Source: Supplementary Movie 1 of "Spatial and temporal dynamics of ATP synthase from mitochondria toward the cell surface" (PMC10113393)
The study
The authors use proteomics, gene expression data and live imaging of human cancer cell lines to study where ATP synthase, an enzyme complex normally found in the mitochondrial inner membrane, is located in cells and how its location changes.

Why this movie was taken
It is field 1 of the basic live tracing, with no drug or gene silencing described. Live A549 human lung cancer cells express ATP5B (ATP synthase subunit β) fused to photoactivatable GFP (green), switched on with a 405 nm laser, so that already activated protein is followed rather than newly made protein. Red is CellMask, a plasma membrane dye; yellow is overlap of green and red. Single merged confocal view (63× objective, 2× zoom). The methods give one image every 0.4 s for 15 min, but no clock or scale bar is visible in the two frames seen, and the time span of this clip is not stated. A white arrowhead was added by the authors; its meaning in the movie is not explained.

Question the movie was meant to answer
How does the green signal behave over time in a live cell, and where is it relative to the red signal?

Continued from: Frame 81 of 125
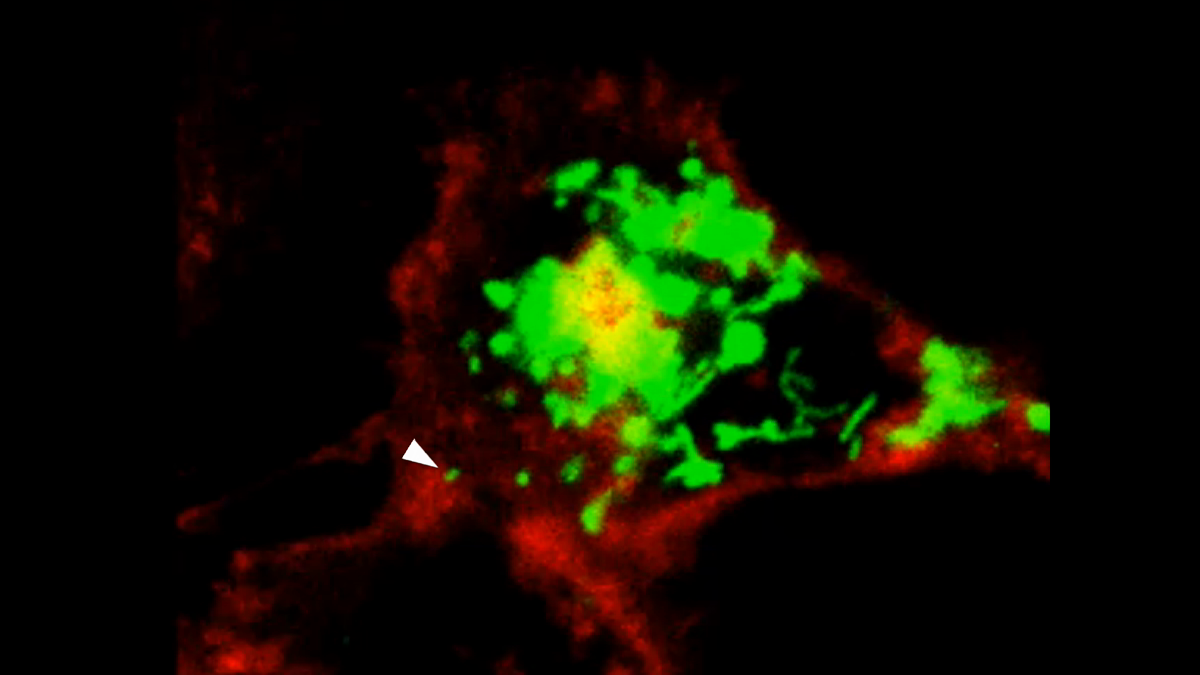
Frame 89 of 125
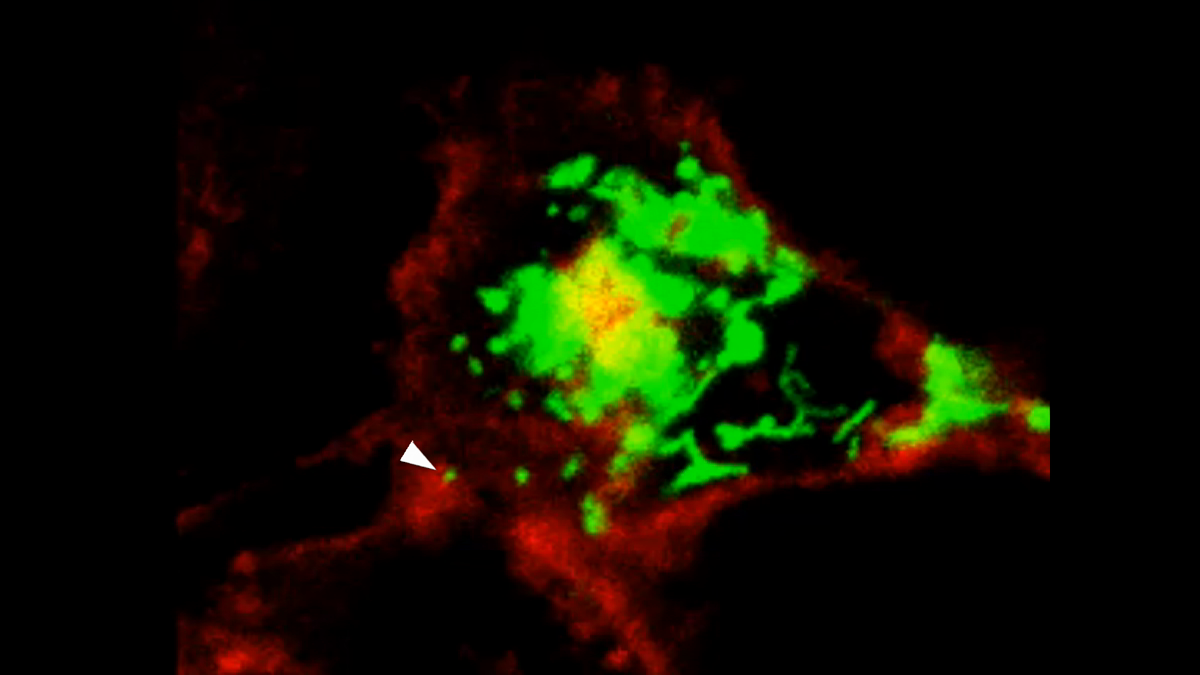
The ATP5B body by the arrowhead has now held its place between two distinct images, the first stillness here that a repeated image cannot explain. It shifted by only about a fifth of its own width while ATP5B elsewhere rearranged, and it remains a discrete spot at the edge of the CellMask-rich corner, slightly overlapping it. The outward run may have slowed or stalled, as expected if cortical actin impedes or captures a carrier, although with an unknown gap the body could also have moved away and returned. Its nearest ATP5B neighbour also barely moved, so this stillness is not specific to the cortex, and no spread along the margin suggests fusion.

Another small body, on the side of the cell beside the central mass, has moved about one of its widths toward the margin and become brighter and rounder. This mostly restores the distance from the margin it had two images earlier, so it looks like back-and-forth motion rather than a second outward run. The stalk below the mass has faded further, almost parting the round body from it. The thin link on the large round body beside the mass has thickened into a neck, and the short branched tubule below has stretched sideways. Mitochondrial fission, fusion and tubule pulling could do this, as could tubules entering or leaving the optical section.

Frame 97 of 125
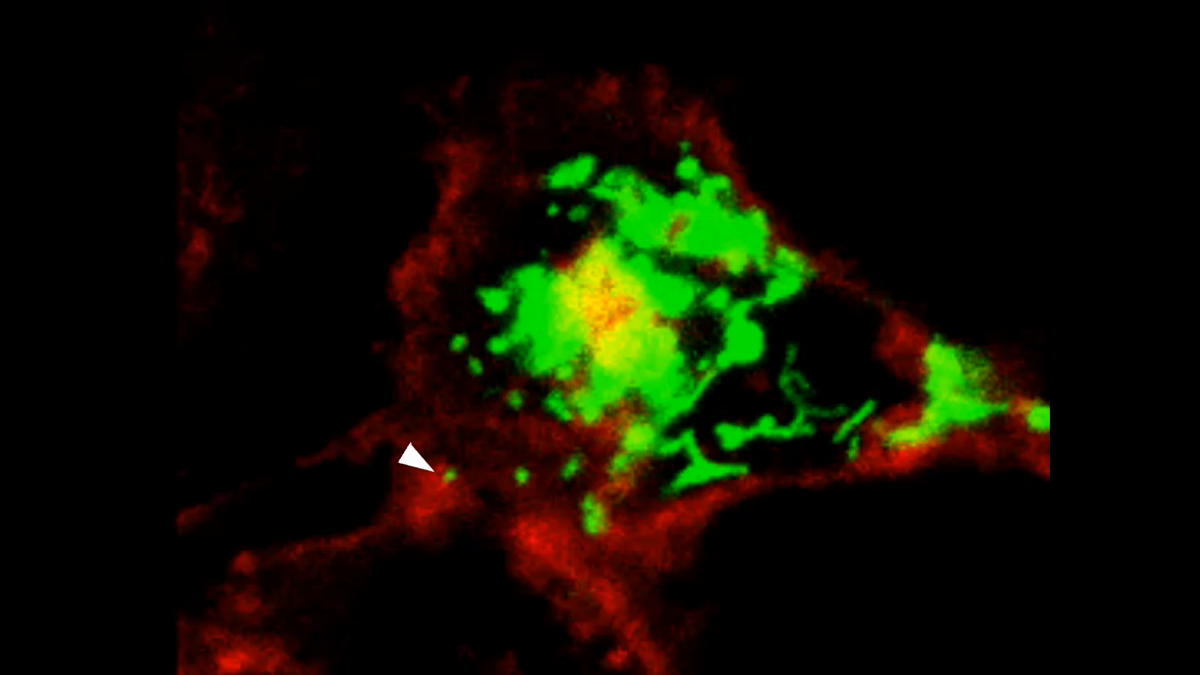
The ATP5B pool shows no visible change over this interval. The small body by the arrowhead stays at the edge of the CellMask-rich corner, and the neck on the large round body and the sideways-stretched branched tubule also persist. The grain of both signals repeats while only the drawn arrowhead creeps, so this is probably another held image and does not lengthen the pause.

The body remains a compact spot that meets or slightly overlaps CellMask signal. Confocal resolution is coarser than the distance between a docked organelle and the membrane, especially in depth, so this contact fits a carrier at the cortex, a mitochondrial fragment beneath it, or passage under a membrane fold. No ATP5B has visibly spread into the margin.

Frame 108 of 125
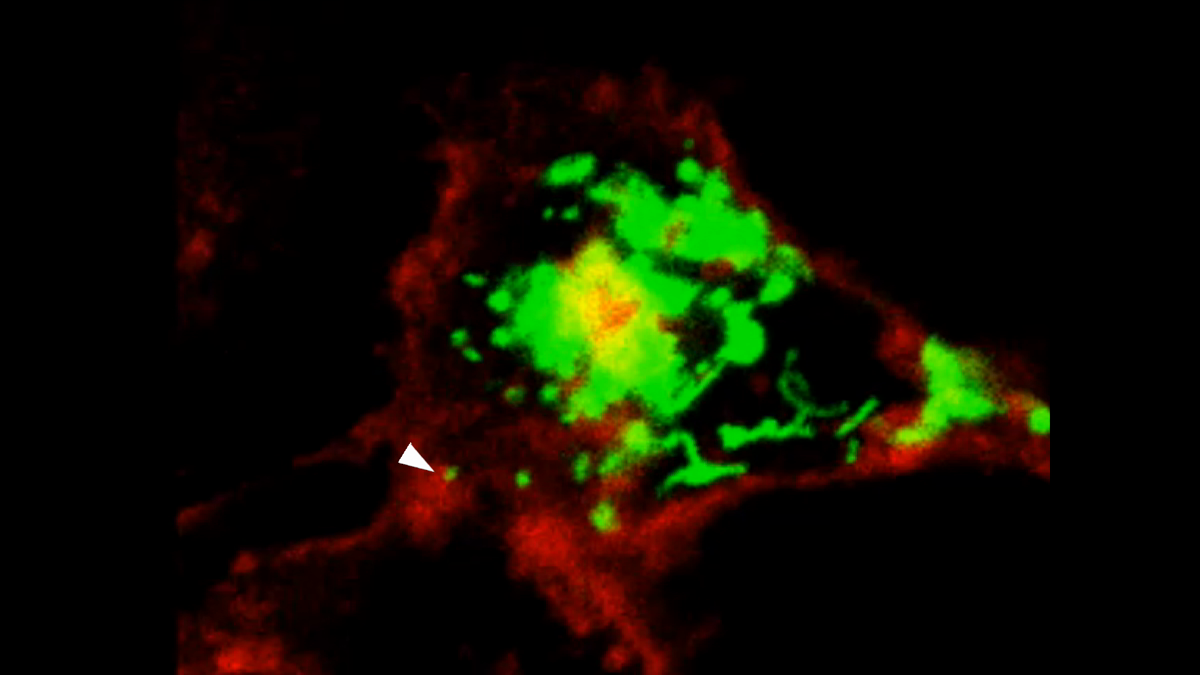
The ATP5B body by the arrowhead has now kept its place at the edge of the CellMask-rich corner through three distinct images, while bodies below the central mass shifted by half a width to nearly a full width. That makes a chance return less likely and a real stall more likely, perhaps through capture by cortical actin or loss of its motor. Its nearest neighbour also barely moved, so a cortical tether is not required. The body is still a compact spot, with no ATP5B spreading along the margin.

On the side of the central mass facing that margin, a pointed ATP5B body has become rounder, and a small separate body now lies just beyond where its tip was. Near the opposite side margin, the small body beyond the rounded lobe is again clear of it. Both suit fission or budding of small mitochondrial fragments, though bodies entering the optical section would look alike. The neck on the large round body has broadened rather than parted, joining it more fully to the ATP5B beside it, while its link to the branching arm has thinned; fusion or a change of tilt could do this.

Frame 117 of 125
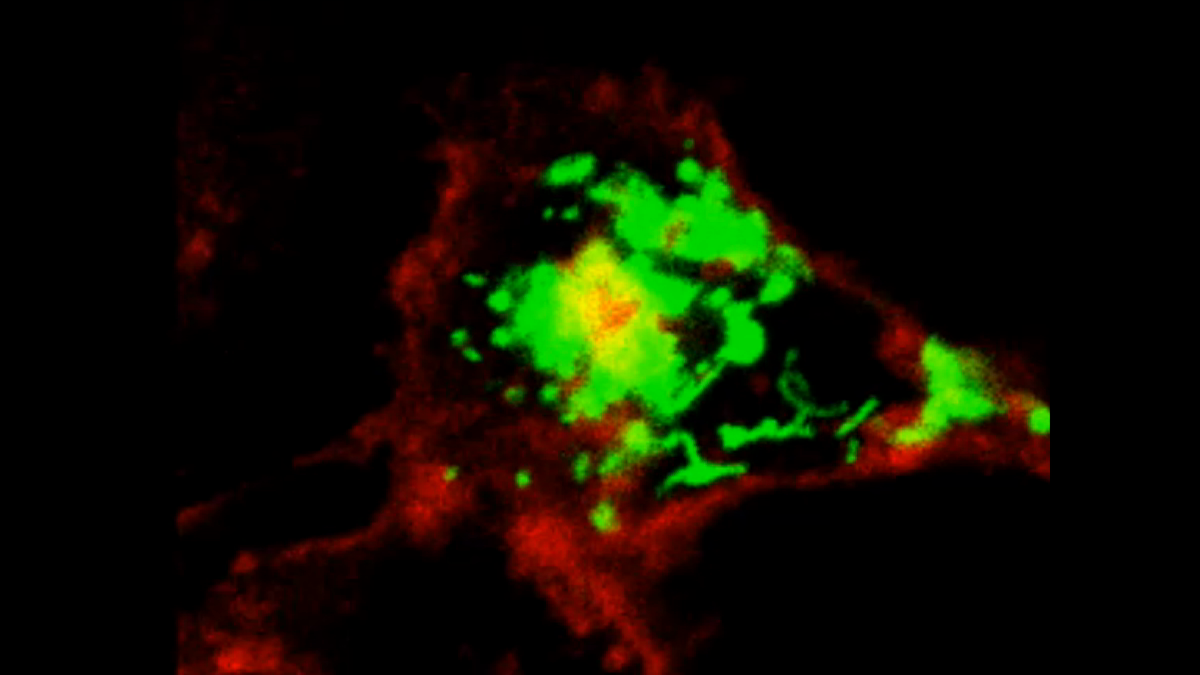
The ATP5B pool shows no visible change over this interval. Only the authors' arrowhead has disappeared, while the grain of both signals repeats, so this is probably the same image held, and it adds nothing to the stall seen across three distinct images.

The small body it marked remains at the edge of the CellMask-rich corner, a compact spot with slight signal overlap and no ATP5B spreading along the margin; the cell's outer boundary is still some four to five body widths away. Most activated ATP5B still lies in the probable mitochondria of the central mass and network. So far, the cell appears to have moved one small ATP5B-carrying body by a net four to five of its own widths toward its periphery, probably along the cytoskeleton, if the same body was followed throughout. Whether that body is a mitochondrial fragment or a vesicle, and whether it later fuses with the plasma membrane, remains unresolved; a mitochondrial matrix or membrane marker and a surface-only label could help separate these.

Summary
ATP5B, the catalytic β subunit of ATP synthase, is normally imported into mitochondria. Photoactivation here follows protein the A549 cell already has. Throughout, most ATP5B stays in a central mass and branching tubules, probably mitochondria: in the paper's companion movie of ATP5B with a mitochondrial marker, the two signals largely overlap. The clip gives no clock. It holds seven recorded images, changing at frames 14, 33, 51, 70, 89 and 108, so speeds cannot be measured.

The marked small body moves toward a CellMask-rich corner by frame 14, partly back by 33, outward by 51 and 70, then stays at the corner's edge in the images at 70, 89 and 108. Its net shift is four to five of its own widths. If it is one body, cytoskeletal carriage followed by a stall fits best, but jostling is not excluded. Its nearest neighbour moves little over a width in total and the margin hardly moves, so cell drift does not explain the displacement. Meanwhile tubules bend, links come and go, and small bodies appear beyond tips of the network, as in mitochondrial fission and fusion, or movement through the optical section.

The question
The movie answers this partly. Most activated ATP5B remains inside the cell, while its network changes shape and small bodies shift independently (frames 14, 33, 51, 70, 89 and 108). One body makes net progress toward the CellMask-rich periphery (frames 1, 23, 65 and 89) and ends slightly overlapping that signal (89, 117), still some four to five body widths inside the cell's outer boundary. This shows relocation toward the periphery, assuming it is the same body. It does not show fusion, insertion or surface exposure, because the body stays compact and no ATP5B spreads along the margin. The strongest overlap is in the central mass from the start, and is not evidence of delivery. The body could be a mitochondrial fragment or a vesicle. Work in A549 cells describes carriage of ATP synthase from mitochondria to the surface along microtubules by Drp1 and the kinesin KIF5B [PMC10272197]; no motor or track is labelled here.

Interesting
1. The marked body stalls at a dense CellMask patch where the cell extends into thin processes. Cortical actin might capture it there, or it may lie under a membrane fold. Confidence is low, since a neighbour away from the corner also barely moves. Continuous tracking with labelled actin and microtubules, plus nocodazole or latrunculin, would test this.

2. Small bodies appear beyond two tips of the network. A tapered tubule on the central mass (frame 65) becomes rounded (70, 89), then a separate body lies beyond it (108, 117). A lobe beside the side margin grows a bud (14) that looks separate at 33, touches again at 51 and is clear at 108. Supplementary Movie 2 shows the same cell, shares six of these images and continues: there the lobe's small body moves on toward the membrane, and small bodies remain apart from the rounded one at first. This could be fission or budding of mitochondria-derived carriers. Confidence is moderate, because bodies could have entered the section. Fast z-stacks with outer-membrane and matrix markers, and DRP1 knockdown, would test it.

3. ATP5B and CellMask overlap persistently in the central mass. Internalised dye may gather among mitochondria near the nucleus, perhaps at endosome contacts. The persistence is clear, but the cause is uncertain. Imaging soon after staining, blocking endocytosis, and adding endosome markers with super-resolution would separate this from membrane above or below, or signal bleed-through.

